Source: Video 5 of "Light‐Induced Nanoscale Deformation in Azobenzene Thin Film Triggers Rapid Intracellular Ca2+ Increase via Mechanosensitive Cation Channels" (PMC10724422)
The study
The authors grow a layer of MDCK II dog kidney epithelial cells on a fibronectin-coated, light-sensitive azobenzene film (DR1-glass, about 250 nm thick). Scanning a 488 nm laser over chosen regions makes the film move under the cells at the nanometre scale. They record calcium in the cells and test which ion channels matter.

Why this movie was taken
It is one of a set of drug tests. Yoda1 (10 µM), which makes the mechanosensitive channel Piezo1 easier to open, was added about 15 min before stimulation. The film was stimulated in a multi-region pattern (15 thin rectangles, each 1.4 × 80 µm; one pass, 346 µW/µm²). The protocol records 10 baseline frames before stimulation. Grey signal is the cytosolic calcium sensor jRCaMP1b, brighter when calcium rises. Single confocal view, about 1.23 s per frame, clock 0 to 121.77 s. Scale bar 20 µm.

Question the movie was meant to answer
With Yoda1 present, does calcium in the cells change after the film is stimulated, and if so, where and when?

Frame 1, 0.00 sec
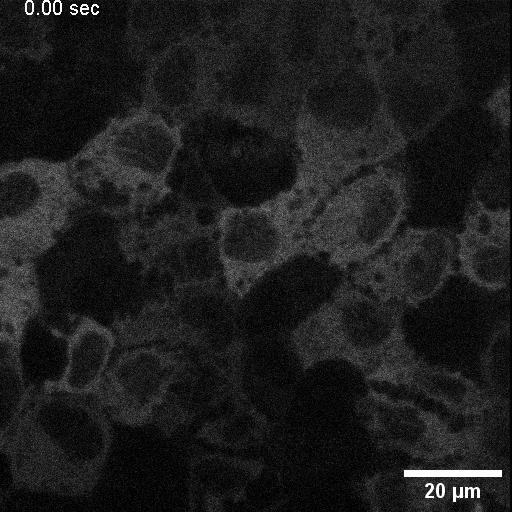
This is a sheet of MDCK II kidney epithelial cells, joined to their neighbours by junctions and gripping the fibronectin-coated film from below, normally through integrins. Such cells keep cytosolic calcium near 100 nM, thousands of times below the level outside, by pumping it out and into the ER. Opening even a few channels can therefore raise it quickly. Piezo1 is one such channel, gated by membrane tension. Yoda1, reportedly already present, makes it open at lower tension, so small film movements could admit more calcium, perhaps amplified by ER release or passed to neighbours.

At this first baseline frame, before the scheduled stimulation, the layer looks to be at rest: jRCaMP1b is dim throughout, and no cell or patch of cytoplasm flares above the rest. The sensor fills the cytoplasm but is weaker in the nuclei, which appear as dark ovals, and is excluded from small round compartments, probably vesicles or vacuoles. Nearly black cells sit beside moderately bright ones, most likely because sensor expression varies, so brightness between cells does not rank their calcium; each must be compared with itself over time. If Yoda1 is aboard, it has not left an obvious calcium flare here, although one frame cannot exclude a modestly raised resting level.

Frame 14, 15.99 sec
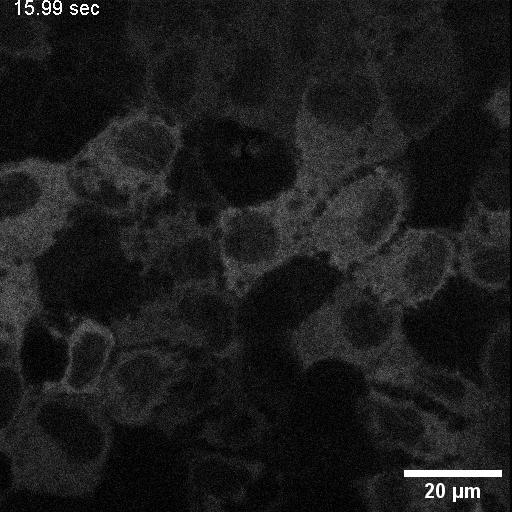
The sheet makes no abrupt, shared calcium response, though the ten baseline frames should have ended at about 11 to 12 s. Two separate cells instead begin small rises. The cell at the right of the central group has gained about 10% over its baseline, and a dimmer cell below and left of centre 5 to 10%, in nucleus and cytoplasm alike, while the neighbours of each dim slightly. A change that stops at a cell's border and includes its nucleus fits a small calcium rise better than focal drift, which should move neighbours together. A change in cell height remains possible, because the first cell's voids also fill in and its cytoplasm was already creeping up during the baseline. The stimulating light is an unlikely cause, as jRCaMP1b does not photoswitch (PMC4846379).

In the paper's untreated movie most of the sheet brightens by the eleventh frame, most responding areas more than twofold within ten frames. Piezo1 gates within milliseconds in other cells, so a comparable influx would show here by now. The nearly black cell above centre has developed a dark line with brighter sides, but this began within the baseline and so owes nothing to the stimulation.

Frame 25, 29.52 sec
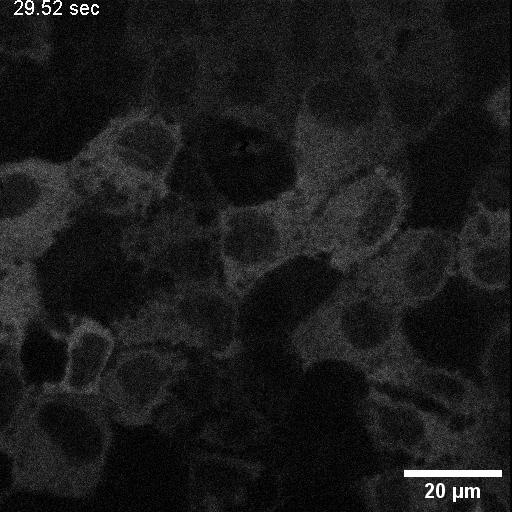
The two responding cells now part ways, about 17 to 18 s after the probable stimulation. The cell at the right of the central group peaks about 10% above baseline at 16 to 17 s, drops below its starting level by about 21 to 22 s and is now roughly 15% under it. The dimmer cell below and left of centre keeps climbing and holds about 15 to 20% above baseline in cytoplasm and nucleus. These are probably small, unsynchronised calcium rises, one brief and one sustained. No front passes from either cell to its neighbours, so gap junctions or ATP are not visibly relaying them.

Most other cells lose signal, faster than during the baseline. The central cell and the cell left of it fall about 20%, while the larger cells at the left edge fall less than 10%. Such different rates across shared borders are hard to explain by bleaching or uniform focal drift alone. These cells may be clearing calcium that Yoda1 had raised, or changing height; many small voids fade as they dim, which favours at least some shape or focal change.

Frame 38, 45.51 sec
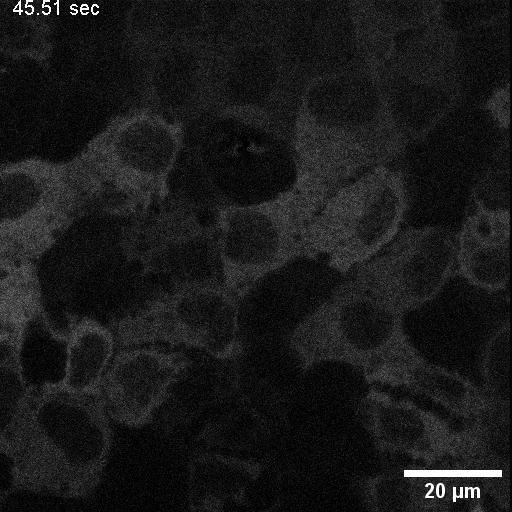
The dimmer cell below and left of centre still holds its raised signal, now probably 33 to 34 s after film stimulation: jRCaMP1b stays about 15 to 20% above baseline in its cytoplasm and nucleus, though many other cells keep fading. A plateau this long fits continued entry balanced by pumping better than a single release, though a change in the cell's height could also hold the signal up. The cell at the right of the central group has fallen to about 70 to 75% of its start, well below the level it rose from, so it has done more than recover from a brief transient. No new cell flares and no wave spreads.

The fading is uneven. The central cell is down by about a quarter and the small bright-rimmed cell at lower left has begun to drop, while the cell at the far lower left hardly changes. Voids beside the upper-left nucleus blur over the same time. One possibility is that the roughly 15 min in Yoda1 had left calcium raised in some cells, with pumps now lowering it; bleaching and shape changes surely contribute too. This movie does not show the cells before the drug, so it cannot separate these.

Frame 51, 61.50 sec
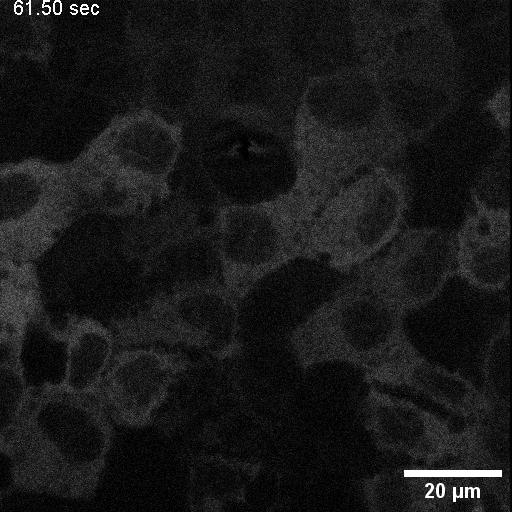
The one sustained rise is now subsiding, probably about 50 s after film stimulation: the dimmer cell below and left of centre falls from 15 to 20% above baseline to about 7 to 8%. Its neighbours still show no matching rise, so the response stays within one cell. The cells that faded first approach a floor: the cell at the right of the central group and the central cell settle near 70% of their starting signal, and their decline slows. Bleaching alone should dim cells more evenly, so cell-specific calcium lowering or shape change probably contributes.

The rounded cell at the right edge brightens by up to about 10% between roughly 47 and 56 s and then falls back. It had dimmed earlier and does not exceed its starting level, so this is weak evidence of calcium entry. The process on its upper side, already faintly present, is easier to see.

In other cells, Yoda1 slows Piezo1 inactivation and lowers the pressure needed to open it (PMC4456433), which should prolong entry through opened channels. Only one cell shows a slow, sustained rise of that kind, so tension may have been too small or channels too few elsewhere.

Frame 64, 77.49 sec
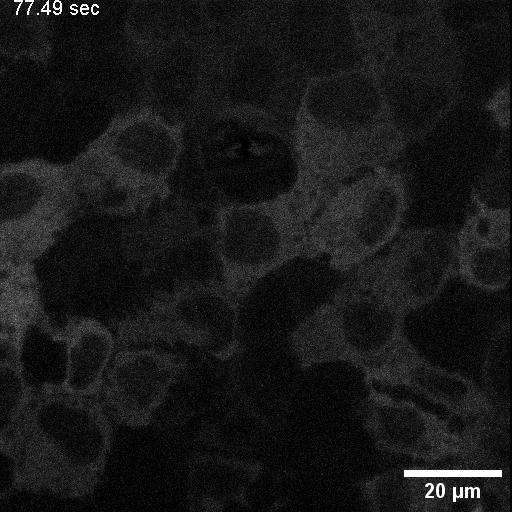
The raised cell below and left of centre is back near its starting signal, now probably about 65 s after film stimulation, so its rise lasted roughly a minute. The dim cell just beneath it now changes instead: from about 64 s its nucleus and much of its cytoplasm lose nearly a fifth of their jRCaMP1b signal within some 12 s, while cells around it change less. It had not risen above baseline first. A drop in calcium is possible, but so is a change in that cell's height or position in the focal plane; its confinement to one cell argues against bleaching. The upper-left cell also fades further, whereas the larger cells at the left edge stay level.

No front crosses the sheet. In wounded MDCK layers, ATP from the injured cell releases stored calcium in its neighbours (PMC5769656). No such spread appears here, so the small rises earlier probably stayed too weak or local to recruit it, and the film movement probably tore no cells open.

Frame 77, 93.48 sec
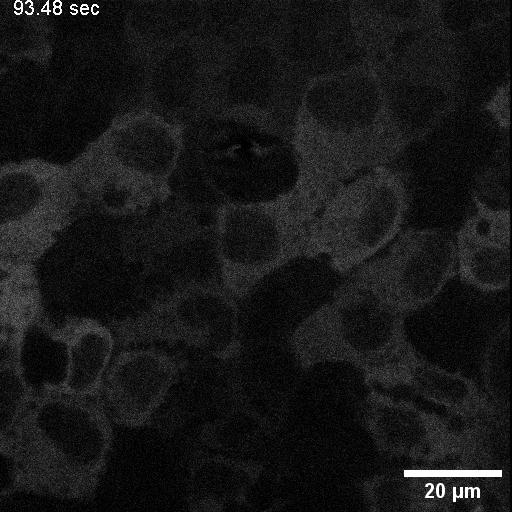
The cells show no new calcium rise, now probably about 80 s after film stimulation, and most have reached a nearly steady signal. The cell below and left of centre is the main exception: it continues down to about 10% below its start, so its earlier rise has fully ended. The cell at the right of the central group stays near 70% of its start, and the dim cell that dropped before the last view holds its lower level. Calcium in these cells is either back at rest or lower than at the outset; a raised Yoda1 level at the start could explain the latter, but that is a guess.

In the nearly black cell above centre, the dark core keeps enlarging and bright streaks flank it. It has grown gradually since the baseline without spreading to other cells, which fits a local, progressive change in the cell or the film under it better than a calcium event.

The cells show no gradual climb, rounding or loss of sensor, so there is no sign of calcium overload or membrane rupture. If Yoda1 sustains a small Piezo1 leak, pumps probably match it, although bleaching could hide a slow, slight rise.

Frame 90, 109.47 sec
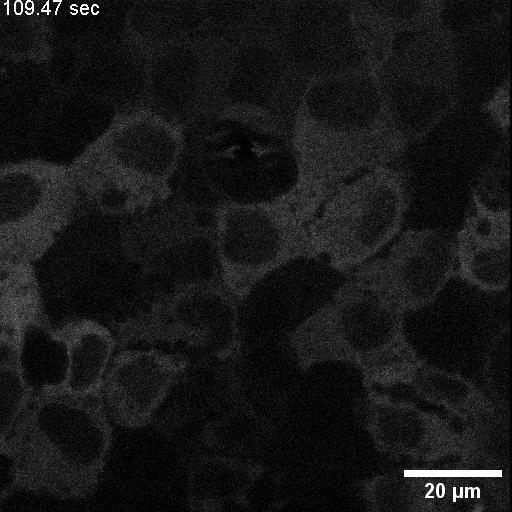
The dim cell beneath the earlier responder partly recovers, now probably about 97 s after film stimulation: its nuclear and cytoplasmic signal climbs by about a tenth but stays below its starting level. A dip followed by a return is not bleaching; it could be a small calcium change or slow movement of that cell through the focal plane. The earlier responder above it keeps falling, so the two neighbours do not share a signal. No cell flares and no front spreads.

At the border of the cell right of centre, the gap along its upper left side reopens as a longer, beaded dark line and its bright lower rim softens, while its cytoplasm fades by several percent. A calcium rise should brighten that cytoplasm, so slow junctional movement or focal drift is more likely.

The stimulated rectangles are not marked, so the few cells that did change cannot be placed inside or outside them. The nearly black cells may carry too little sensor to show a response, but a strong signal passed from them through gap junctions or ATP should have reached brighter neighbours, and none appears.

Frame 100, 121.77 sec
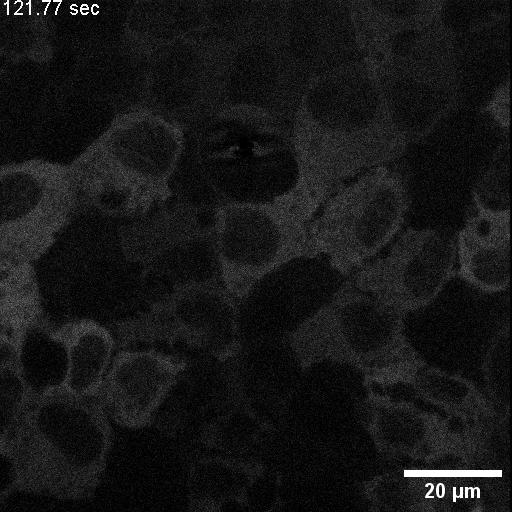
The cells end the movie quiet, probably about 110 s after film stimulation. jRCaMP1b flares in no cell, and the cell below and left of centre and the one beneath it stay about level, a little below their starting signal. The gap along the upper left of the cell right of centre becomes a narrower, more continuous line without any brightening beside it.

For the question asked, the sheet gave no large, synchronous or spreading calcium response. Two cells rose modestly near the expected stimulation time: one by about 10%, peaking at 16 to 17 s and gone within seconds, the other by about 20%, lasting roughly a minute. Both are probably calcium, but a height change is not excluded, and one was already creeping up in the baseline. In the paper's untreated movie most cells respond at once and far more strongly, so this layer's response looks blunted. Calcium already raised by Yoda1, too little tension at the channels or weaker film movement could each explain that. The frames confirm neither the drug nor the film movement, and one layer per condition cannot say what Piezo1 did.

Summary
MDCK II cells grip the film through adhesions and join one another by junctions. Pumps keep their cytosolic calcium low, so film movement that stretched the membrane could open Piezo1 and admit calcium. Yoda1 should ease that opening, and ER release, gap junctions or ATP could then amplify or spread the signal.

At 0.00 s jRCaMP1b was dim and uneven from cell to cell. Stimulation probably began around 11–12 s. The sheet as a whole did not brighten, but two separate cells did. The cell at the right of the central group rose about 10%, peaked at 16–17 s and was below its starting level by about 22 s. The dimmer cell below and left of centre rose about 20%, held this from about 22 to 45 s and was back near its start by 77.49 s. Many other cells dimmed faster after about 11 s than before: the central cell lost about 30% by 61.50 s and then levelled off, while the left-edge cells lost under 15%. The whole field ended about 25% dimmer. The cell beneath the sustained responder dipped by nearly a fifth at about 64–77 s and partly recovered by 109.47 s.

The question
Calcium probably rose a little in two cells near the expected stimulation time, and nowhere did it rise strongly, synchronously or as a wave. The movie therefore answers partly: compare 0.00, 15.99, 29.52, 45.51 and 77.49 s. The rises stop at cell borders and include the nuclei, while neighbours dim, which fits calcium better than drift. Changes in cell height or focus are not excluded, and the first cell's cytoplasm was creeping up in the baseline. In the paper's untreated movie about three quarters of the sensor-bearing area brightens by more than 30% after the tenth frame, against almost none here. This layer's response thus looks blunted, perhaps because calcium was already raised, because little tension reached the channels or because the film moved less. Drug, film movement and stimulated sites are unconfirmed in the frames, so this does not show what Yoda1 or Piezo1 did.

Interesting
1. Cells dim at different rates, and the decline steepens close to the expected stimulation time. Calcium may be falling from a Yoda1-raised level, or cells may be changing height, with bleaching on top (low confidence in which). A calcium-insensitive red protein in the same cells, with recordings before and after the drug, would separate these.

2. The nearly black cell above centre develops a dark line with brighter sides, visible by about 5 s and so before the expected stimulation. It widens throughout into a dark core with bright streaks. The change is clear, but its cause is not. It could be a vacuole, a membrane fold, local damage, or film deformed around a defect by the imaging light. Membrane dye, z-stacks, film reflection images and cell-free film would tell.

3. Many small voids, especially in the upper-left cell and in cells right of centre, fade by 61.50 s, and one near the upper-left nucleus is distinct again by 93.48 s. Vesicles may be moving or shrinking, or cells shifting through the focal plane (low confidence in a real loss). Fast z-stacks with a fluid-phase endocytic tracer would test this.

4. Dark, sometimes beaded lines between cells thin and reopen, notably right of centre (29.52, 93.48 and 121.77 s). They may be lateral spaces changing with fluid transport or junction tension, with moderate confidence that they lie between cells. Membrane and junction markers with an extracellular dye, in unstimulated controls too, would tell.

